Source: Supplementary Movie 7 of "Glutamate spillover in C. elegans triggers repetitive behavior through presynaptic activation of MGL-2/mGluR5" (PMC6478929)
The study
The authors study how clearance of the neurotransmitter glutamate by glia affects neural circuits and movement in the nematode C. elegans, partly by comparing wild-type animals with mutants lacking the glial glutamate transporter GLT-1.

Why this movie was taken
It is the wild-type recording of AVA, an interneuron that drives backward movement. A first-day adult is held in a microfluidic device, immobilised with tetramisole, with food-conditioned medium (bacteria removed) supplied continuously. AVA expresses iGluSnFR (extracellular glutamate sensor) and RCaMP (calcium indicator). The two colour channels of the same field are shown side by side: left, glutamate, measured in the outlined region on the AVA process; right, calcium, measured in the AVA cell body (arrow). Images are shown in false colour; the colour scale is not given, but brighter colours appear to mean stronger signal. One image per second for 9 min, played at 30x speed; many movie frames are duplicates. No clock or scale bar is visible.

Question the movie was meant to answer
How do the glutamate signal at the AVA process and the calcium signal in the AVA cell body behave over time in a wild-type animal, and how do they relate to each other?

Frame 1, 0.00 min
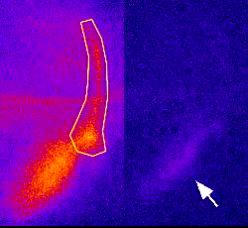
AVA is a command interneuron whose axon drives the motor neurons for backward movement. In other work, its process in the nerve ring receives glutamate from sensory neurons and interneurons, largely through AMPA-type (GLR-1) and NMDA-type (NMR-1) receptors, whose opening depolarises AVA and lets calcium in. Nearby CEPsh glia wrap the nerve ring and carry GLT-1, which takes glutamate back up and so should keep each release brief and local. Here iGluSnFR on AVA's surface reports the glutamate reaching the process, while RCaMP reports whether the cell body responds. Tetramisole paralyses the muscles, so AVA can be active without the worm reversing. With glial clearance intact, the recording tests whether spontaneous glutamate rises coincide with AVA activation.

AVA is probably inactive at the start: RCaMP in the cell body next to the arrow is barely above background, as expected for low resting calcium. iGluSnFR already outlines the process, with a stronger patch at its base and a still brighter cell body outside the measured region. That pattern need not mean high glutamate, because the sensor glows somewhat without ligand and its amount and focus vary along the cell. Only changes over time can separate resting sensor signal from release.

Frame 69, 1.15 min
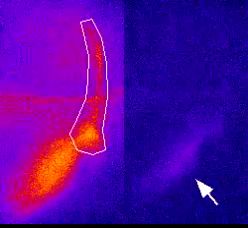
AVA stays in its quiet state for this first minute or so. RCaMP in the cell body remains just above background, without the sustained rise expected if the neuron depolarised and calcium entered. In other recordings of immobilised worms, AVA switches between low and high activity states that can each last tens of seconds or longer, so a minute of low calcium fits one such inactive period, with the reversal circuit probably not engaged.

iGluSnFR along the process is equally steady: the brighter base and the fainter distal stretch keep their relative strengths, with differences no larger than frame-to-frame flicker. This supports reading most of that pattern as resting sensor signal, perhaps with some constant ambient glutamate, rather than a release event in progress. Brief releases cleared within a few seconds could fall between the moments compared here, so AVA's inputs need not be silent. The interval gives a joint baseline but cannot yet test how glutamate and calcium are coupled.

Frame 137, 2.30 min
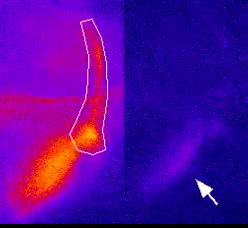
AVA remains in its low-activity state, now for more than two minutes. RCaMP in the cell body wavers slightly but never climbs away from its resting level, so there is no sign of the lasting calcium entry that would mark a switch into the reversal-driving state.

The sensor on the process does creep upward: from about 1.5 min iGluSnFR at the base slowly strengthens, by roughly a twentieth of its level, with a much smaller gain in the distal stretch and almost none along the shaft. No step or brief burst stands out. The cell body outside the measured region and the surrounding tissue brighten slightly too, so a slow focus drift is a likely cause, but a small build-up of ambient glutamate around the base cannot be excluded. Either way it is too weak or too local to activate AVA. Otherwise release and uptake appear to stay in balance, probably with help from GLT-1, although low release alone would look the same. The sensor has not faded, so bleaching is not hiding a large rise.

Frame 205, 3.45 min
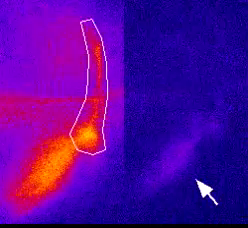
AVA receives one brief pulse of glutamate in this interval but does not switch on. At about 2.95 min iGluSnFR brightens together at the base and in the distal spot, peaks near 3.0 min and is back down by 3.05 min. The pulse lasts about five seconds, and the cell body carrying the same sensor gains much less and does not jump, so a short burst of presynaptic release is the likeliest cause, though a momentary focus change is not ruled out. The quick return fits release stopping while uptake and diffusion clear the rest, with GLT-1's part unknown.

RCaMP in the cell body does not respond to the pulse and stays at its resting level throughout. The input was therefore probably too small or too short to depolarise AVA past the point where its own calcium channels open, or it was offset by inhibition from other parts of the locomotor circuit.

Apart from the pulse, the base continues its slow upward creep while the cell body gradually shifts sideways, which fits drift better than sustained release.

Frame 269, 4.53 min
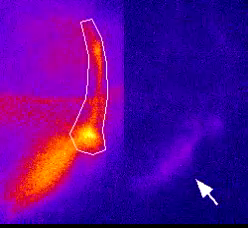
Glutamate now reaches AVA's process in a sustained rise, larger than the brief pulse near 3.0 min. iGluSnFR holds its level until about 4.45 min, then within roughly five seconds brightens at the base, along the shaft and in the distal spot, and is still climbing at 4.53 min. The sensor on the cell body gains only slightly, which argues against a general illumination change and fits release onto the process from presynaptic neurons. A focus shift affecting mainly the process remains possible until the rise is seen to persist or decay.

AVA's cell body has barely answered. RCaMP takes one small step at about 4.52 min, just beyond its flicker, about three seconds after glutamate began to rise. Receptor-driven depolarisation may only be starting, with most somatic calcium still to come; RCaMP also responds with some delay. The confinement to the process is compatible with GLT-1 limiting spread, but local release alone could produce it, and clearance cannot yet be judged.

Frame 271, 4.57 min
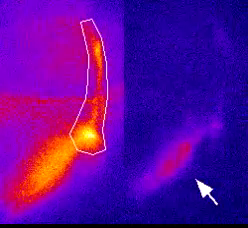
AVA now begins to answer: calcium is entering the neuron. RCaMP in the cell body climbs steeply over two successive seconds, gaining most of its rise by 4.57 min, and the adjoining base of the process strengthens too. iGluSnFR in the same cell body keeps nearly the same shape and level, so a focus shift is an unlikely explanation. AVA is probably depolarising and opening voltage-gated calcium channels, which carry the signal to the cell body far faster than calcium could diffuse from distant synapses.

Glutamate at the process is still rising in these two seconds, at the base and in the distal spot, as it reaches its new high level. The order, glutamate first and the steep somatic calcium rise about five seconds later, fits excitation through glutamate receptors. The abruptness of the calcium rise after a more gradual glutamate climb suggests a threshold in AVA or its circuit. Part of the delay may be summation or RCaMP kinetics, and electrical or other synaptic input could contribute. Neither signal has fallen, so clearance remains untested.

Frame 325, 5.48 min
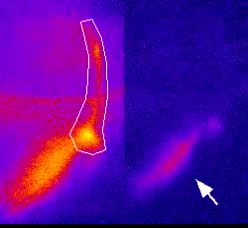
AVA enters a strong active state that then slowly relaxes. RCaMP in the cell body peaks within about two seconds of the last note, stays near that peak until about 4.9 min, then declines steadily, losing about a fifth of its rise by 5.43 min. Calcium entry therefore probably weakens, through channel inactivation, adaptation or calcium-activated conductances, although RCaMP bleaching or slow drift could add to it. In a free worm this state would probably favour reversal.

Glutamate at the base stays near its new level, broken by short dips near 4.8, 5.0 and 5.26 min that barely mark the calcium signal, while the distal spot and shaft ease gradually. At about 5.46 to 5.48 min it drops sharply at base, shaft and distal spot together, by about two thirds of the rise at the base, within two to three seconds. Because iGluSnFR releases glutamate within a fraction of a second, the long high level probably reflects repeated release, and this drop a pause in it, with uptake and diffusion clearing the rest. RCaMP falls with it at 5.48 min, by about a fifth of its remaining rise, so AVA does respond to a deep enough loss of input.

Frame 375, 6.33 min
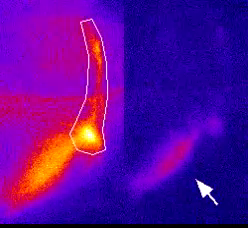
AVA stays in its active state while its glutamate input begins to come in bursts separated by short pauses. iGluSnFR at the base recovers fully within about two seconds of the 5.48 min drop, then climbs to higher peaks than before, interrupted by dips of a few seconds near 5.77, 5.94 and 6.17 to 6.22 min. The shaft and distal spot dip at the same times. The deepest, near 6.2 min, removes most of the elevation at the base, and by 6.25 min the signal is back at its highest level. Release that stops and restarts is the likely cause, with uptake and diffusion lowering glutamate during each pause.

AVA's calcium follows these pauses. RCaMP in the cell body slips slightly at 5.77 and 5.94 min, then loses about two fifths of its elevation at 6.2 min and regains it by 6.27 min, each change trailing glutamate by a second or two. That delay makes a shared focus shift an unlikely cause. Between dips the two signals still diverge: glutamate at the base reaches higher peaks while RCaMP tops settle a little lower, so calcium follows the timing of the input more than its size, perhaps because AVA adapts.

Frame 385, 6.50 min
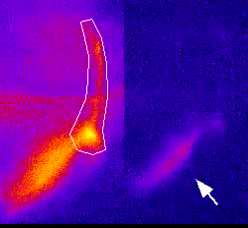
Glutamate at AVA's process falls again. iGluSnFR at the base eases only slightly until 6.43 min, then loses most of its elevation within about two seconds, and the shaft and distal spot dim with it; the trough is reached at about 6.48 to 6.50 min. Presynaptic release has probably paused, letting uptake and diffusion lower the glutamate quickly, though GLT-1's share cannot be read from this.

AVA's calcium falls too, and clearly: RCaMP in the cell body holds until 6.45 min, then loses over a third of its elevation by 6.50 min, about a second behind glutamate, as it did in the pause near 6.2 min. The neuron remains above its early resting level but has partly lost its drive, so calcium removal briefly outpaces entry. The sensor on the cell body changes far less, and the delay between the two signals argues against movement as the main cause. A pause like the last one is as likely as the episode's end.

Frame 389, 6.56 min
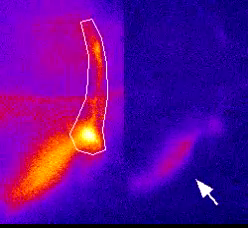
Glutamate is reaching AVA's process again, so the fall at 6.50 min was another pause within the active episode rather than its end. iGluSnFR stays low until about 6.51 min, then jumps back to its full level at the base by 6.53 min and holds there through 6.56 min, while the distal spot also strengthens. A rise within about a second points to a fresh burst of presynaptic release, perhaps from several inputs, briefly outpacing uptake and diffusion. The hold suggests release is continuing, since the sensor itself would lose glutamate faster.

AVA's calcium follows: RCaMP in the cell body reaches its lowest point at 6.51 min, as glutamate is already starting back up, then regains most of its loss by 6.55 to 6.56 min, one to two seconds after the glutamate jump. This order fits excitation that re-opens calcium entry in a neuron that had only partly relaxed. The sensor on the cell body brightens only slightly, which argues against a general illumination change.

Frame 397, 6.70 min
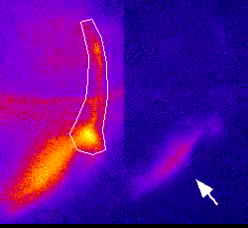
Glutamate at AVA's process falls again, ending a burst that lasted about nine seconds from its onset at 6.53 min. iGluSnFR at the base and in the distal spot eases a little from about 6.6 min, then both drop together at 6.68 min and are low at 6.70 min. The shared timing suggests that inputs along the process pause in concert. Once release slackens, uptake and diffusion can evidently lower glutamate within a couple of seconds, as in the fall before 6.50 min. Rapid clearance fits working GLT-1, but only the mutant comparison could show its share.

AVA again follows after a short delay: RCaMP in the cell body holds until about 6.66 min, then by 6.70 min has lost roughly a quarter of its elevation and is still falling, along with the adjoining process base. Somatic calcium is thus not simply smoothing over these pauses. It trails them by a second or two and falls only part of the way, because calcium removal and RCaMP need longer than the pause lasts, or because AVA's own currents and other inputs keep it partly depolarised.

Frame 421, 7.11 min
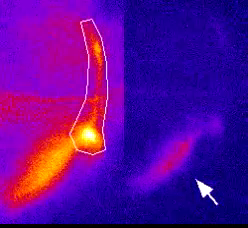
Glutamate keeps reaching AVA's process in repeated bursts with short pauses. iGluSnFR recovers within about three seconds of the 6.70 min trough, stays high until about 6.95 min, is low for roughly four seconds around 7.0 min, then is high again from 7.04 to 7.11 min. Base, shaft and distal spot fall and rise together, so presynaptic inputs along the process are probably active in concert, perhaps driven by a shared upstream circuit. The quick falls suggest that uptake and diffusion pull glutamate down whenever release pauses, although GLT-1's share remains unknown. The sensor on the cell body changes far less.

AVA's calcium follows each of these turns. RCaMP in the cell body bottoms at about 6.72 min, is back near its previous level by 6.8 min, loses about a third of its elevation at 7.02 min and recovers by about 7.1 min, each time a second or two after glutamate. AVA therefore stays active overall, but its calcium is modulated by the input within seconds. It does not return to rest, as expected if each pause ends before removal is complete or if sustained depolarisation persists.

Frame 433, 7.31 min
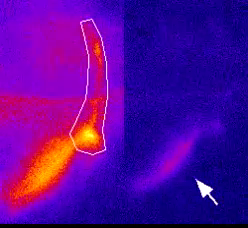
Glutamate input to AVA slackens again, and the neuron's calcium again falls behind it. iGluSnFR at the base eases briefly near 7.17 min, stays high until 7.24 min, drops by 7.27 min and is still low at 7.31 min, with the shaft and distal spot dimming too. The fall within about two seconds repeats the quick clearance seen at earlier pauses, as expected when release wanes and uptake and diffusion take over.

RCaMP in the cell body begins to ease by 7.27 min, then by 7.31 min has lost nearly half of its elevation, slightly more than in any earlier pause, as the adjoining process weakens too. The lag of about two seconds suggests that AVA is losing excitatory drive and that calcium removal now outpaces entry. Calcium is still above its early resting level and still falling, so AVA may be starting to switch off, but a recovery of input within the next second or two, as in the earlier pauses, would make this another dip. The iGluSnFR signal on the cell body barely changes, so focus is an unlikely main cause.

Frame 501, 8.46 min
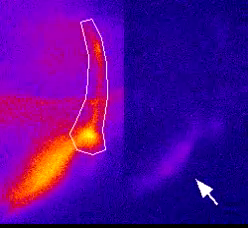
AVA has now switched off, so the drop at 7.31 min was the end of its active episode rather than another dip. RCaMP in the cell body keeps falling, losing most of the remainder with a time constant of about six seconds, and by about 7.5 min is close to its early resting level, where it stays through 8.46 min. A fast fall that then flattens is expected if AVA repolarises, its voltage-gated calcium channels close, and pumps and exchangers remove the remaining calcium. Bleaching should not fade the signal this abruptly and then level off.

Glutamate at the process shows no recovery: the base and distal spot settle slightly below their 7.31 min level, close to the floor of the earlier dips. Those dips therefore look like near-complete pauses in the detectable extra release, and they differed from this one mainly in ending after about four or five seconds. Without renewed release AVA probably lost the drive that had restored its calcium each time; inhibition or its own currents may also have helped end the episode. Raised glutamate and raised calcium thus begin and end nearly together, which supports coupling without proving that glutamate alone controls the switch. Low glutamate afterward fits intact uptake, but does not isolate GLT-1's part.

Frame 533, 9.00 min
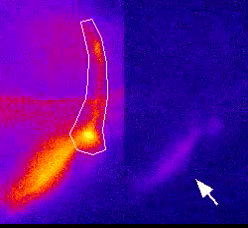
AVA stays switched off to the end of the recording, about a minute and a half after its calcium fell. RCaMP in the cell body and adjoining process stays low and faint, with no renewed climb, so calcium entry has probably returned to its resting balance with removal. Glutamate at the process shows no burst. iGluSnFR at the base and in the distal spot strengthens slowly and slightly, but the cell body carrying the same sensor gains as much and the shaft does not follow, which fits focus or drift better than release.

This second joint quiet period strengthens the link seen in the single active episode, in which raised glutamate came first by a few seconds, its deeper pauses were followed within a second or two by partial falls in calcium, and its final loss preceded the return of calcium to rest. One episode cannot show that glutamate causes the switch. The lack of lingering glutamate after the bursts fits intact clearance, but GLT-1's share needs the mutant comparison.

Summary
AVA drives backward movement. In other work, glutamate on its process opens receptors that depolarise it and admit calcium, while glial GLT-1 removes the transmitter. Here AVA stayed inactive for about four and a half minutes, with RCaMP in its cell body barely above background. One glutamate pulse of about five seconds, near 3.0 min, reached the base and distal spot without any calcium response. From about 4.45 min iGluSnFR rose along the process for good, and somatic calcium rose steeply three to five seconds later, by 4.57 min. Calcium peaked at 4.6 to 4.9 min, then declined by nearly a third of its rise by about 6.0 min, while glutamate at the base reached higher peaks. Glutamate then came in bursts, with deep dips near 5.48, 6.2, 6.50, 6.70 and 7.00 min, as expected if release repeatedly paused against uptake and diffusion. Calcium followed each with a partial fall. Glutamate dropped for the last time by 7.27 min, and calcium fell from then on, nearing rest by about 7.5 min and staying low to 9.00 min. The base and distal spot remain stronger at 9.00 than at 0.00 min, mostly through a slow creep shared in part with the cell body and its surroundings, so focus drift is likely.

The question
In this animal the two signals are closely coupled in time. Both are low early, both high during one active episode of about 2.8 min, and both low in bursts' absence afterward. Glutamate leads at the onset by three to five seconds and at the end by about two. Within the episode, pauses of a few seconds remove over half of the glutamate elevation at the base, and calcium follows one to two seconds later, losing about a fifth of its elevation at 5.48 min and a quarter to nearly a half at the later ones. These fractions come from the false-colour scale and are approximate. The order and the consistent lag argue against a shared movement artefact. Size is not proportional: the pulse at 3.0 min evoked no calcium, and calcium tops sank while glutamate peaks grew. One episode in one animal cannot establish causation. In the companion glt-1 mutant recording AVA's calcium switches up and down about fourteen times in 9 min, against one long episode here, but two single animals cannot isolate GLT-1's role. iGluSnFR can itself delay uptake by buffering glutamate [PMC7255799], so clearance rates here are not a direct measure of the transporter.

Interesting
AVA ignored the brief glutamate pulse at 3.0 min, about half the size of the later onset step, yet switched on abruptly at 4.55 min. AVA or its circuit may have a threshold in input size or duration. Confidence is moderate for the pulse and low for the threshold; graded optogenetic release with voltage imaging would test it.

Calcium fell only part of the way in each pause, but decayed to rest with a time constant of about six seconds once a pause did not end. Slow calcium removal and RCaMP kinetics could explain this without sustained intrinsic currents, since the pauses lasted only about four or five seconds. I am fairly sure of the pattern, less of the cause; silencing glutamatergic inputs for longer periods would separate them.

Calcium slowly declined from 4.9 to about 6.0 min while glutamate at the base did not. Resting RCaMP after the episode is no lower than before it, so bleaching is an unlikely cause and adaptation in AVA is plausible. A receptor antagonist and a calcium-insensitive reference fluorophore would help.

